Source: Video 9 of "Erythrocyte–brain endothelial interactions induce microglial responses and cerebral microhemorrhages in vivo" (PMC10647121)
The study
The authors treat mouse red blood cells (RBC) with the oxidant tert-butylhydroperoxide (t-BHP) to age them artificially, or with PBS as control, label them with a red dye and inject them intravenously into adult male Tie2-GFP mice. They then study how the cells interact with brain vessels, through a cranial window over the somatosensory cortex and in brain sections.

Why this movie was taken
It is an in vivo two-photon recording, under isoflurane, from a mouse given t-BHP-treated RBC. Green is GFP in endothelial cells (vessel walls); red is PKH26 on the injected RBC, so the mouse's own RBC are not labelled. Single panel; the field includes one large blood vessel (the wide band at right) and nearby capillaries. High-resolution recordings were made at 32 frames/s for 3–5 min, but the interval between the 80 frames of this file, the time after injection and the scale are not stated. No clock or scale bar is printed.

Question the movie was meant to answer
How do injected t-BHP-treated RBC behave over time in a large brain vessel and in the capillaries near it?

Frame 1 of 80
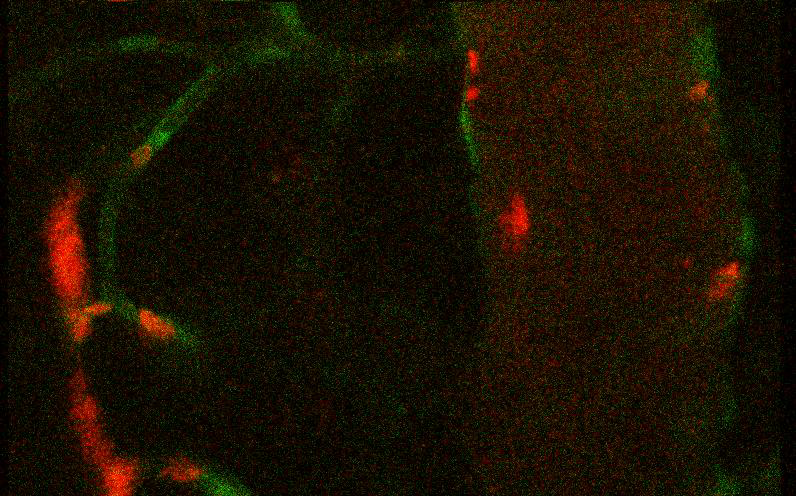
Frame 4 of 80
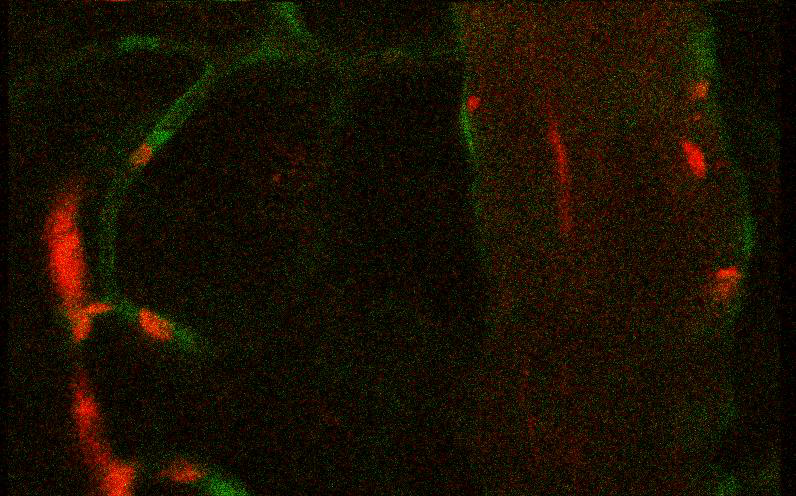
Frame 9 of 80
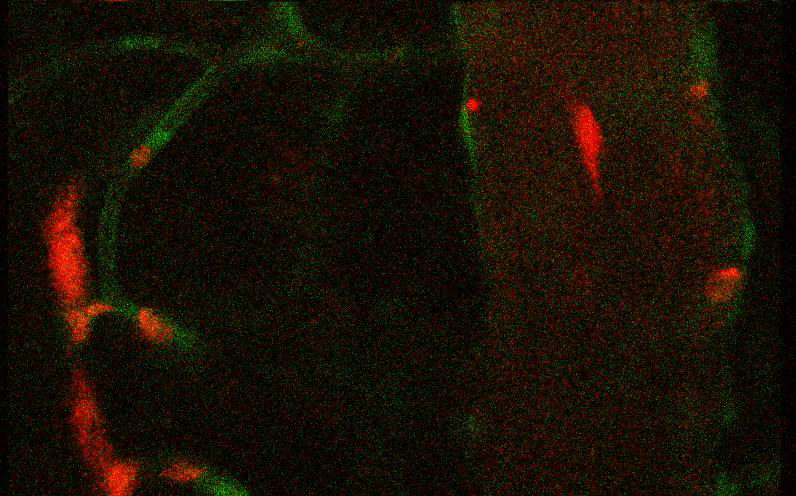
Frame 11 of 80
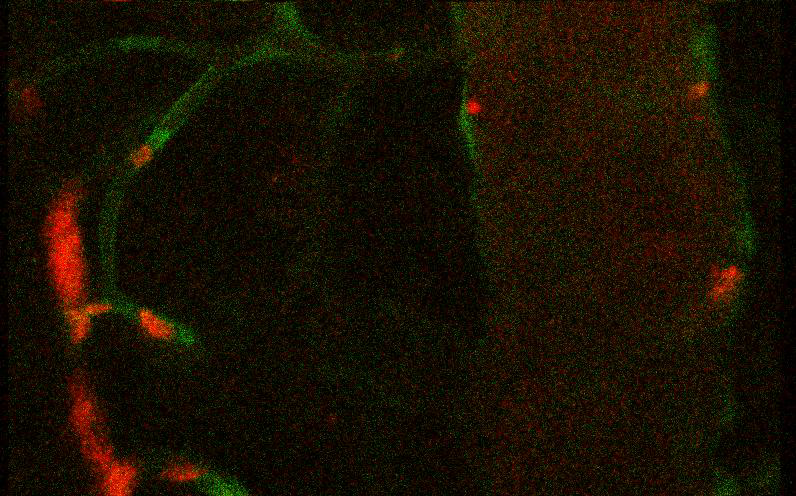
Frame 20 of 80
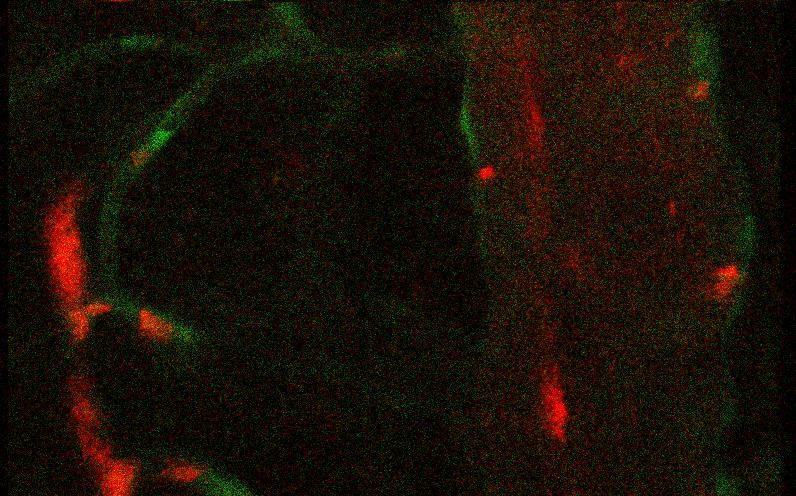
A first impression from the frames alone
Arrested cells sit beside the brightest endothelial GFP patches. Seen: the body in the curved capillary, the one past the branch-point arc and the one beside the lower column each directly abut a bright GFP patch. The upper far-wall attachment lies on another bright patch, and the creeping cell paused in frames 4-11 at the near end of one before moving past it. Inference: bright patches may be endothelial cell bodies bulging into the lumen, so arrest could depend on local narrowing or on surface properties near the nucleus, rather than only on the red cell. Alternative: both signals are brightest where a vessel is in focus, which would create the association.

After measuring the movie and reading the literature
Stuck red cells show no clear bright-spot preference
All five stuck red-cell bodies tested in this movie lie close to bright green stretches of vessel wall, but such stretches are so common that this is not clearly more than chance, and only 5 of 10 bodies in four other treated-cell movies do the same.

The tests that would settle this, a nuclear label, a plasma dye and a z-stack, are not available here, so nothing below identifies a bright patch as an endothelial cell body or measures the lumen.

The juxtapositions are real in the pixels. In 3 of 3 named capillaries a stopped body lies beside brighter green. The separate patches are not red leakage: red is at background there, and moving cells add at most about 2% to green. Two of the far-wall peaks lie exactly under the attached cells. Two PBS cells in Video 1 raised green at their own pixels by 5-6% of the red change while stopped, so peaks under a cell are poor evidence for a patch in the wall.

I asked how often a body placed at random on the same traced vessel would lie near a bright stretch. Within 8 px, 3 of 5 bodies here do, against 2.6 expected. That limit misses two pairs seen by eye, with gaps of 18 px, so I widened it. Within 20 px, 5 of 5 do, against 3.3 expected, p=0.10, or 0.066 when random sites are matched for local wall brightness. A stricter patch threshold gives 3 of 5, p=0.49. This movie alone therefore leans toward an association without showing one. In four other t-BHP movies 5 of 10 bodies lie within 20 px, against 6.7 expected, and the pooled count is 10 of 15 against 10.0. In the PBS movie 0 of 2 lie within 8 px. Power is low: 0.31-0.59 with five bodies and 0.65-0.95 with fifteen for a strong planted effect. A weak preference is not excluded.

The single creeping cell gives mixed evidence. It paused just upstream of the brightest wall in frames 3-11, then passed beside it at 9 px per frame, its fastest stretch, and slowed again beside dim wall. Its speed and wall brightness were unrelated (rho 0.06).

In the curved capillary, outer width at the patch was unchanged. A role for branch mouths is an impression by eye, and shared focus was not tested.

The paper reports overlap of some stalled cells with endothelium and plots vessel diameter, but in the text and Figs 1-5 I found no measure of bright patches. The nearest published work maps obstructions by depth and branch order; another notes that protruding nuclei could add resistance. The likeliest reading is coincidence among frequent patches; a cause is not shown.

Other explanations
1. Endothelial cell bodies narrow the lumen and trap stiff cells: about 17%. For: 3 of 3 named capillary bodies lie within 20 px of a patch (p=0.16). Against: no excess in 10 bodies elsewhere. In the one vessel where I compared it, outer green width at patch and body is 16-20 px against a median of 17.4. Lumen and nuclei untested.
2. Branch mouths and narrow segments set arrest: about 12%. For: by eye only, Video 5's body and both PBS bodies sit near a junction; Video 7's body is in a stretch 17 px wide. Against: that movie's median is 19, and the curved-capillary body is mid-segment. No formal test.
3. The plug at (163,136) is a lodged GFP-positive blood cell: about 6%, one event. For: fills the width with a blunt edge; Tie2-GFP+ cells occur in peripheral blood. Against: a face-on endothelial cell would look the same.
4. Sticky wall near nuclei: about 5%. Against: 1 of 1 creeping cell was fastest at the brightest wall; it did pause before it.

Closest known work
Nearest: PMC5919759 (opened). Same: Tek-GFP mice, in vivo imaging of where cortical capillaries obstruct. Different: location by depth and branch order, spontaneous and microsphere plugs; nuclei counted at pruned branch points, not at arrest sites.
PMC10503221 (opened): says endothelial nuclei can protrude into the lumen and may raise resistance; no arrested cells, nuclear regions avoided in measurement.
PMC10647121 (opened; source): overlap of stalled cells with endothelium, no patch measurement.
PMC8962364 (opened): stalling through leukocyte adhesion. PMC3132462 (opened): circulating Tie2-GFP+ cells. PMC4641192 and PMC7671188: search openings only.
Left as new: only an untested question, whether arrest sites lie nearer endothelial cell bodies than chance; my count does not show it.

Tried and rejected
Red leakage as the cause of the separate patches: rejected, red is at background there.
Drift or repeats: rejected.
8 px limit alone: it missed two juxtapositions seen by eye (gaps 18 px), so I reran at 8, 12, 20 and 30 px, two thresholds and a brightness-matched null; this movie moved toward an excess at 20 px, the others did not.
First automatic peaks included peaks under cells; redone with cells masked.
Video 3 against Video 4 green ratios: inconclusive, vessels without cells also dimmed 1.2-2.6 fold.
My earlier draft credited shared focus and stop-linked green; dropped or narrowed, focus is untested and the green change was measured in two PBS cells only.
Creeping-cell track is dimmer and less certain from frame 68.

